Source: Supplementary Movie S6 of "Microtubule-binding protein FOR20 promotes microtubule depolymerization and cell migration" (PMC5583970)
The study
The authors use purified proteins and cultured human cells to ask whether FOR20 binds tubulin or microtubules, whether it affects microtubule dynamics, and whether it has a role in cell migration.

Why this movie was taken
It is the control without GFP-FOR20, to be compared with a matching movie with 1 µM GFP-FOR20. There are no cells. Short microtubule seeds made from porcine brain tubulin (10% TAMRA-labelled, stabilised with GMPCPP) are held on a cover glass by anti-TAMRA antibody, with 12 µM tubulin containing Alexa 594-labelled tubulin, and GTP, in solution. Seeds and any microtubule extending from them both appear red (561 nm laser). Green is presumably the GFP channel (not stated for this movie); no GFP protein was added. Single panel, TIRF microscopy. The methods give one image every 2.5 s for this type of assay; no clock is printed. Scale bar 5 µm.

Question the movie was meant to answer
How do the lengths of individual microtubules behave over time at each end of the seeds when GFP-FOR20 is absent?

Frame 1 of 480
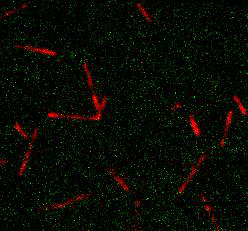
The system is purified tubulin exchanging with microtubule ends, with no cells, motors or FOR20. GMPCPP, a barely hydrolysable GTP analogue, keeps the seeds from depolymerising, and antibody tethers them to the glass. In solution, 12 µM GTP-tubulin can add to both ends. From other work, the plus end grows faster and undergoes catastrophe more often, while the minus end is slower and steadier. GTP hydrolysis behind the tip leaves a GDP lattice that holds only while a GTP-rich cap protects it; once the cap is lost, the extension should shrink back until it meets the stable seed. The movie will show how far, how fast and how often each end does this on tubulin's intrinsic chemistry alone, the baseline for adding GFP-FOR20.

Scattered, separate filaments already lie on the surface, most a few micrometres long. Several are uneven, with a bright stretch adjoining a dimmer one. These could be seed and freshly grown lattice, so elongation may have begun before recording, but seed and extension share a channel and brightness alone does not say which is which: the seeds carry only 10% TAMRA-tubulin, so new Alexa 594 lattice may well be the brighter part. Overlap or a tip lifting out of the TIRF field could look similar. Polarity is unmarked, so plus and minus ends must be inferred from their behaviour. The GFP channel shows only diffuse speckle, with no filament decoration, as expected without GFP protein.

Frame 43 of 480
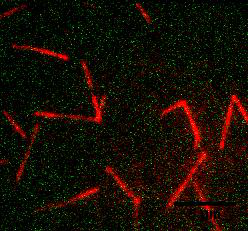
Net growth dominates this interval: GTP-tubulin is adding to seed ends faster than it leaves, and no extension clearly collapses back to its seed. Over these 105 s the faster ends gained roughly 1–1.5 µm (about 0.5–0.9 µm/min), while their opposite ends often gained only a few tenths. That asymmetry suggests plus and minus ends, although the short bright filament on the right lengthened substantially at both ends: one end gained most of its length early, perhaps partly by settling onto the glass, while the other advanced more steadily to a neighbour. The resulting corner is probably two tips meeting or overlapping, not a bent microtubule.

On the upper-left and lower-left microtubules, the lattice added here is at least twice as bright as the older stretch beside it, so bright stretches are more likely recent extension than seed, at least on these two. The new lattice on the long horizontal filament is dimmer than its bright stretch, so the rule is not secure. GTP caps are probably intact on most growing tips. The late brightening, with raised background, is probably illumination or focus, not lattice thickening.

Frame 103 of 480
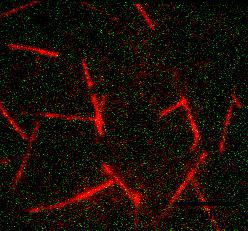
Dynamic instability is now clear: most ends keep adding tubulin, while two extensions undergo catastrophe, losing lattice far faster than they built it. The upper-left microtubule lost about 2.3 µm from one end within the first 25 s, then regrew there by about 1.5 µm in two minutes, near 0.7 µm/min, while its opposite end barely moved. The faster, collapsing end is probably the plus end. Regrowth shows that a stable stretch, presumably the seed, survived to template new lattice. Because the bright lattice is what was lost and a dimmer stretch survived, the bright part was probably extension. Later, the microtubule at the far-right corner lost over 1 µm from its lower end within about 10 s and also began to regrow. GTP-cap loss is the likely cause; without FOR20, this is tubulin's own behaviour.

Two other apparent losses are better read as tips moving out of the TIRF field. The lower end of the right-hand diagonal faded and came back within seconds, too fast for regrowth. The left end of the long horizontal filament then dimmed while a faint trace still reached its former tip. Elsewhere, the lower-left microtubule's right end grew to its neighbour. At the central junction, a tip has grown about 1 µm beyond its neighbour, supporting overlap over bending.

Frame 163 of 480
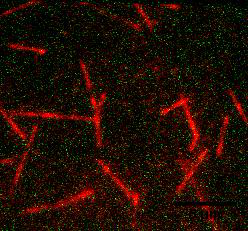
Individual ends now cycle through growth, catastrophe and regrowth. Over these 150 s, the upper-left microtubule's labile end added about 0.5 µm, lost about 2 µm within 20 s, then regrew. It stopped where its first collapse had stopped, which fits a stable GMPCPP seed edge there. The long lower-left microtubule and the right-hand diagonal each lost 3–4 µm from one end within about 25 s, and both regrew. The microtubule above the central junction lost its overlapping lower stretch in about 10 s, opening a gap that it then began to refill. Loss is thus roughly 8–10 µm/min, against about 0.6–0.7 µm/min for growth, as expected when cap loss exposes GDP lattice. Late on, one far-right microtubule lost over 2 µm, separating it from its still-growing neighbour. The tip below the central junction gained only about 1 µm, steadily and without collapse.

The horizontal microtubule's left extension bent and swung before reappearing whole within about 25 s, far too fast for growth, so it had left the TIRF field rather than collapsed, and it kept lengthening afterwards. The long, faint filament at the upper edge also flickers, but it reaches farther at successive reappearances, by about 2 µm in all, so it is probably growing into view while its free tip moves in and out of the TIRF field.

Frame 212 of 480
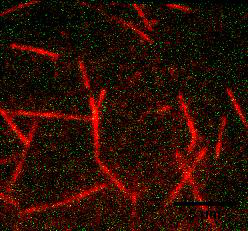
Dynamic instability continues, and most surviving ends are now elongating. Over about 120 s, the lower-left microtubule, the upper-left one's labile end and the lower end of the right-hand diagonal each gained roughly 1–1.5 µm. The central diagonal's lower end lost about 1.5 µm within about 20 s, then began regrowing almost at once; cap loss, followed by renucleation or rescue, probably explains this. The tip below the central junction grew onto the diagonal's upper end, so two microtubules now look like one bent polymer.

At the right-hand corner, two processes overlap. The short arm vanished whole within seconds, and a faint piece later returned near its old position, so a poorly tethered filament that lifts and lands fits best. Its partner, the curved microtubule, is then seen to extend well past the old corner. That upper extension retreated progressively by about 2.5–3 µm within about 15 s, a catastrophe, and then grew back slowly. The corner was therefore two separate microtubules touching. The slow left end of the upper-left microtubule also shortened abruptly, by about 0.3 µm, before creeping out again, a hint that minus-like ends undergo small catastrophes. The long upper filament still flickers but has lengthened by more than 1 µm.

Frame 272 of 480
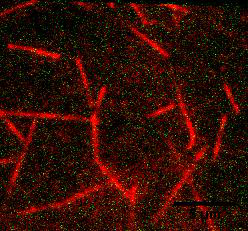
Catastrophe and regrowth recur at the same ends, so each collapse leaves lattice that can template another extension. Over these 150 s, the upper-left microtubule's labile right end grew slightly, lost about 1.3 µm within 15 s, then regrew roughly 1 µm. This time shrinkage stopped about 1 µm short of where both earlier collapses had ended, so it was probably rescued within its own labile lattice rather than at the seed. Within the same 15 s, the microtubule above the central junction lost about 2 µm where it overlapped its neighbour, which became thinner there, then grew back toward it at about 0.7 µm/min. One far-right microtubule's upper end also lost about 1 µm then, returning to where its previous collapse had stopped. Late on, its neighbour's lower end lost at least 1 µm. Meanwhile, the right-hand diagonal's lower end and the upper filament's lower end each gained 1.5–2 µm.

Some apparent loss remains ambiguous. The upper filament's far stretch, about 4 µm, disappeared late, through depolymerisation or by leaving the TIRF field. The diagonal's crossing partner vanished and faintly reappeared, which favours movement. A short microtubule between the centre and right swung back and forth, probably on one tether.

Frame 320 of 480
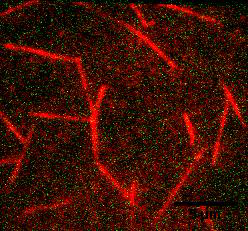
Catastrophe dominates several long extensions in this interval of about 120 s, while other ends keep growing. The curved microtubule right of centre lost about 3.5 µm from its upper end; the part that could be followed retreated at roughly 9 µm/min, in about 15 s. Within seconds its hooked lower end also lost about 0.6 µm, leaving a bright stub that has begun to lengthen, probably a seed with a little lattice. Loss at both ends suggests that neither is immune to catastrophe, though the hook may have lifted. The long horizontal microtubule's left end then lost over 2 µm, and the lower-left one's right end lost about as much in the last 20 s.

Meanwhile, the upper-left microtubule's labile end gained about 1.5 µm and reached its neighbour, and the far-right pair regrew into contact. The short swinging microtubule vanished whole, probably by detaching or lifting, since a stable seed should survive catastrophe.

Correction: the upper filament's far stretch reappeared too quickly for growth, so its earlier disappearance was probably movement out of the TIRF field.

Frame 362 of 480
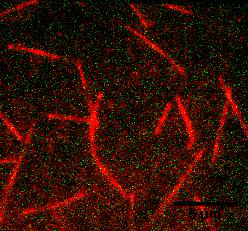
Growth and catastrophe alternate again over these 105 s. The central diagonal's lower end lost about 1.5 µm, then regrew to its crossing partner at roughly 1 µm/min. The horizontal microtubule's left end lost about 2 µm within 15 s and has barely begun regrowing. Two ends that had just collapsed, the lower-left microtubule's right end and the curved one's upper end, regrew about 1.1 µm and 1.6–2 µm. Slow ends failed too: the upper tip of the microtubule crossing the central junction, the left end of the upper-left microtubule and the upper end of the short vertical one beside the central diagonal each shortened abruptly by about 0.4–0.8 µm and stayed shorter. These ends had been creeping out at only 0.1–0.2 µm/min, so they are probably minus ends undergoing small catastrophes.

Other losses are movement. The upper-left microtubule's right end dims, but faint lattice still reaches its neighbour, which suggests a poorly tethered stretch leaving the TIRF field rather than a collapse. The upper-right microtubule's outer stretch disappeared, returned at full length and went again, too fast for growth. The left-hand diagonal's sudden 2–3 µm gain is also too fast, so that stretch probably settled.

Correction: the short swinging microtubule reappeared whole at a changing angle, so it probably lifted on its tether rather than detached.

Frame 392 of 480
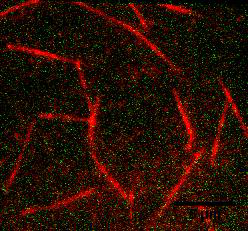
Slow GTP-tubulin addition dominates the ends that can be followed. Over about 75 s, the long horizontal microtubule's left end, the lower-left one's right end and the curved one's upper end each gained roughly 0.6–0.9 µm. All three had collapsed recently, so their surviving lattice is templating new extensions, presumably recapped with GTP-tubulin. The upper-left microtubule's right stretch is visible again and its tip now reaches past the neighbour it had met, so contact did not stop its growth. Partway through, the slow upper tip of the microtubule crossing the central junction shortened abruptly by about half a micrometre, its second such loss.

Late on, the microtubule at the left edge underwent catastrophe: its outer end retreated steadily toward its junction, and more than 2 µm went within about 15 s. Only a faint remnant persists where a stable seed might be expected, so the last piece may also have lifted. In the last few seconds, the upper end of the left microtubule in the far-right pair also began to shorten. The upper filament's far stretch flickered out and back, and the short swinging microtubule vanished again, both favouring movement.

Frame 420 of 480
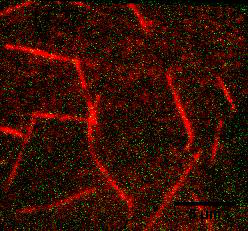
Catastrophe removes two whole extensions near the upper edge. The long upper microtubule shortened progressively from its lower end, losing about 7 µm in roughly 40 s, or about 10 µm/min. Its steadily retreating tip fits GDP lattice peeling away after cap loss, though the faint final stretch could also have lifted. The upper-right microtubule had already gone the same way: its tip retreated steadily to the edge of the field, losing about 3 µm or more within roughly 20 s, and no seed remains in view.

In the far-right pair, the left microtubule's upper end lost a further 2 µm or so, stopping where its earlier collapses had stopped, which fits a seed edge, and then began slow regrowth; its partner's lower end shortened late. Meanwhile, the curved microtubule's upper end gained over 1 µm, and the horizontal one's left end added about 0.5 µm, reaching the left-hand diagonal.

At the left edge, a short bright stub reappeared where the collapsed microtubule had lain, turned to a new angle as it settled, and then grew toward the left-hand diagonal at about 0.6 µm/min or more. It is probably the surviving seed, which had lifted on a loose tether after its extension was lost and is now templating new lattice.

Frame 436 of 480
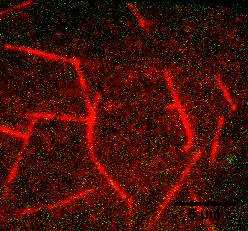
The largest collapse finishes in this interval: the last faint stretch of the long upper microtubule shortens to the edge of the field within about 20 s, so no anchored seed lies in view and the seed is presumably beyond the edge or has lifted. Elsewhere, slow tubulin addition continues. Over about 40 s, the horizontal microtubule's left end gained roughly 0.5 µm and grew past the left-hand diagonal, while the left-edge microtubule extended by a few tenths of a micrometre to meet it. The upper-left microtubule's right tip now reaches well past its neighbour, more than 1 µm beyond it, faint and intermittent as if poorly held to the glass. The lower-left microtubule's right end faded out for about 10 s and returned at its former length, which is movement, not catastrophe.

The left-hand diagonal's lower tip and the upper-edge microtubule's lower tip also fade in and out; tip lifting fits better than brief catastrophe. At the central junction, a crossing microtubule's lower end splayed away from its neighbour and realigned, supporting overlap over branching. A short spur appeared against the curved microtubule and changed angle, probably a loose filament landing.

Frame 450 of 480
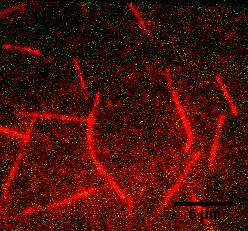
Catastrophe strikes two ends within seconds of each other, at different sites, while growth continues elsewhere. At the central junction, the crossing microtubule's lower end lost about 1.5–2 µm within roughly 10 s, leaving a gap to its neighbour, and then regained a little. The upper-left microtubule's right end, which had grown past the neighbouring microtubule's upper end, then peeled back across it, losing almost 5 µm in about 25 s. Its tip retreated progressively at roughly 8–11 µm/min and is probably still shrinking, as expected for GDP lattice without a cap: it has not yet reached the point where its first two collapses stopped. Because the crossed microtubule stayed put, their former corner was contact, not a bend.

Meanwhile, the horizontal microtubule's left end gained about 0.6 µm and the left-hand diagonal's lower end about 1 µm, though that may include a tip resettling. The curved microtubule's upper stretch dimmed and recovered repeatedly, favouring movement.

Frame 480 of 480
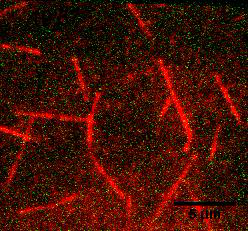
The reaction ends with dynamic instability still running after 20 minutes: cap loss shortens some ends while GTP-tubulin extends others. The upper-left microtubule's right end lost a further 0.6 µm or so within 12.5 s, confirming its shrinkage was unfinished, then regained that length at roughly 0.7 µm/min. Once field drift is allowed for, it stopped within about 0.1 µm of where its first two collapses had stopped, so renucleation from a stable seed edge is the best explanation.

The lower-left microtubule's right end lost about 2 µm within 25 s, mostly in the first half, then regrew several tenths of a micrometre. In the far-right pair, the left microtubule's upper end lost about 1 µm, again to its earlier stopping point, and largely stalled, while its partner's lower end grew steadily. The right-hand diagonal's slow upper end shortened abruptly by about half a micrometre. The curved microtubule's upper end gained up to about 1 µm.

The spur beside it returned and persisted; its slight lengthening may be growth or settling. The left-hand diagonal's tip came and went, favouring movement. Without FOR20, growth stays slow and catastrophes recur, the baseline for comparison.

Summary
Tubulin alone shows dynamic instability here. GTP-tubulin elongates tethered seeds; catastrophe, presumably through GTP-cap loss, then removes much or all of an extension, and surviving lattice supports regrowth. Minute marks on a dim clock confirm 2.5 s per image. During the first 105 s, elongation dominated, fastest at about 0.5–0.9 µm/min. By 255 s, the upper-left microtubule had lost about 2.3 µm within 25 s and was regrowing. Similar cycles recurred at many ends. The curved microtubule's upper end collapsed near 460 s and again near 740 s, then regrew more than 4 µm by the end. Between about 975 and 1070 s, the upper-right and long upper microtubules shrank back to the edge of the field. The upper-left microtubule grew past its neighbour, then lost about 5.4 µm near 1100–1130 s. Cycling continued to 1200 s, with no lasting switch to net growth or loss.

The field drifts by about 0.65 µm. With that removed, three of the upper-left microtubule's four collapses stop within about 0.1 µm of the same point, a probable seed edge. The lattice lost beyond it is brighter than the stretch that survives, so on this microtubule the bright part is extension.

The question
Largely, for fast ends. Without GFP-FOR20, fast ends usually grow at about 0.5–0.9 µm/min, undergo repeated catastrophe with shrinkage at about 6–11 µm/min, and usually regrow (frames 54, 117, 143, 300, 346, 453). Their partners mostly creep out at about 0.1–0.2 µm/min and can also lose 0.3–0.8 µm abruptly (frames 172, 328, 331, 338, 375), so these are probably plus and minus ends, both capable of catastrophe. Polarity is unmarked, seeds share the extensions' channel, and loosely held tips leave the TIRF field, so true catastrophe and rescue frequencies stay uncertain. Lasting, progressive tip retreat followed by slow regrowth separates catastrophe from lifting, after which length returns within seconds (frames 102–132). This control alone cannot show what FOR20 does.

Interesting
1. The curved microtubule's lower hook is lost near frame 304 and is back at a similar angle by about frame 362, lengthening by only a few tenths of a micrometre per minute. The seed end or a tether may set growth direction; lifting or a second filament could mimic this. Low to moderate confidence. Test with distinctly coloured seeds and varied tether density.

2. The upper-left microtubule's third collapse stops about 1 µm short of the probable seed edge and growth resumes (frame 241), whereas the other three run to that edge. This is probably a true rescue within labile lattice. In other work, patches of slowly hydrolysable GTP analogue built into the lattice promote rescue (PMC3260198); a surface tether could also do it. Moderate confidence in the event, low in its cause. Test by asking whether rescues recur at fixed positions, and by varying tether density.

3. The upper-left tip grew well past the microtubule it met near frame 320 and collapsed only around frame 441, so contact did not block growth. It became faint and flickering there, which may reflect riding over the other filament. Moderate confidence in the crossing, low in the cause. Test by comparing growth and catastrophe of crossing and free ends at matched ages.

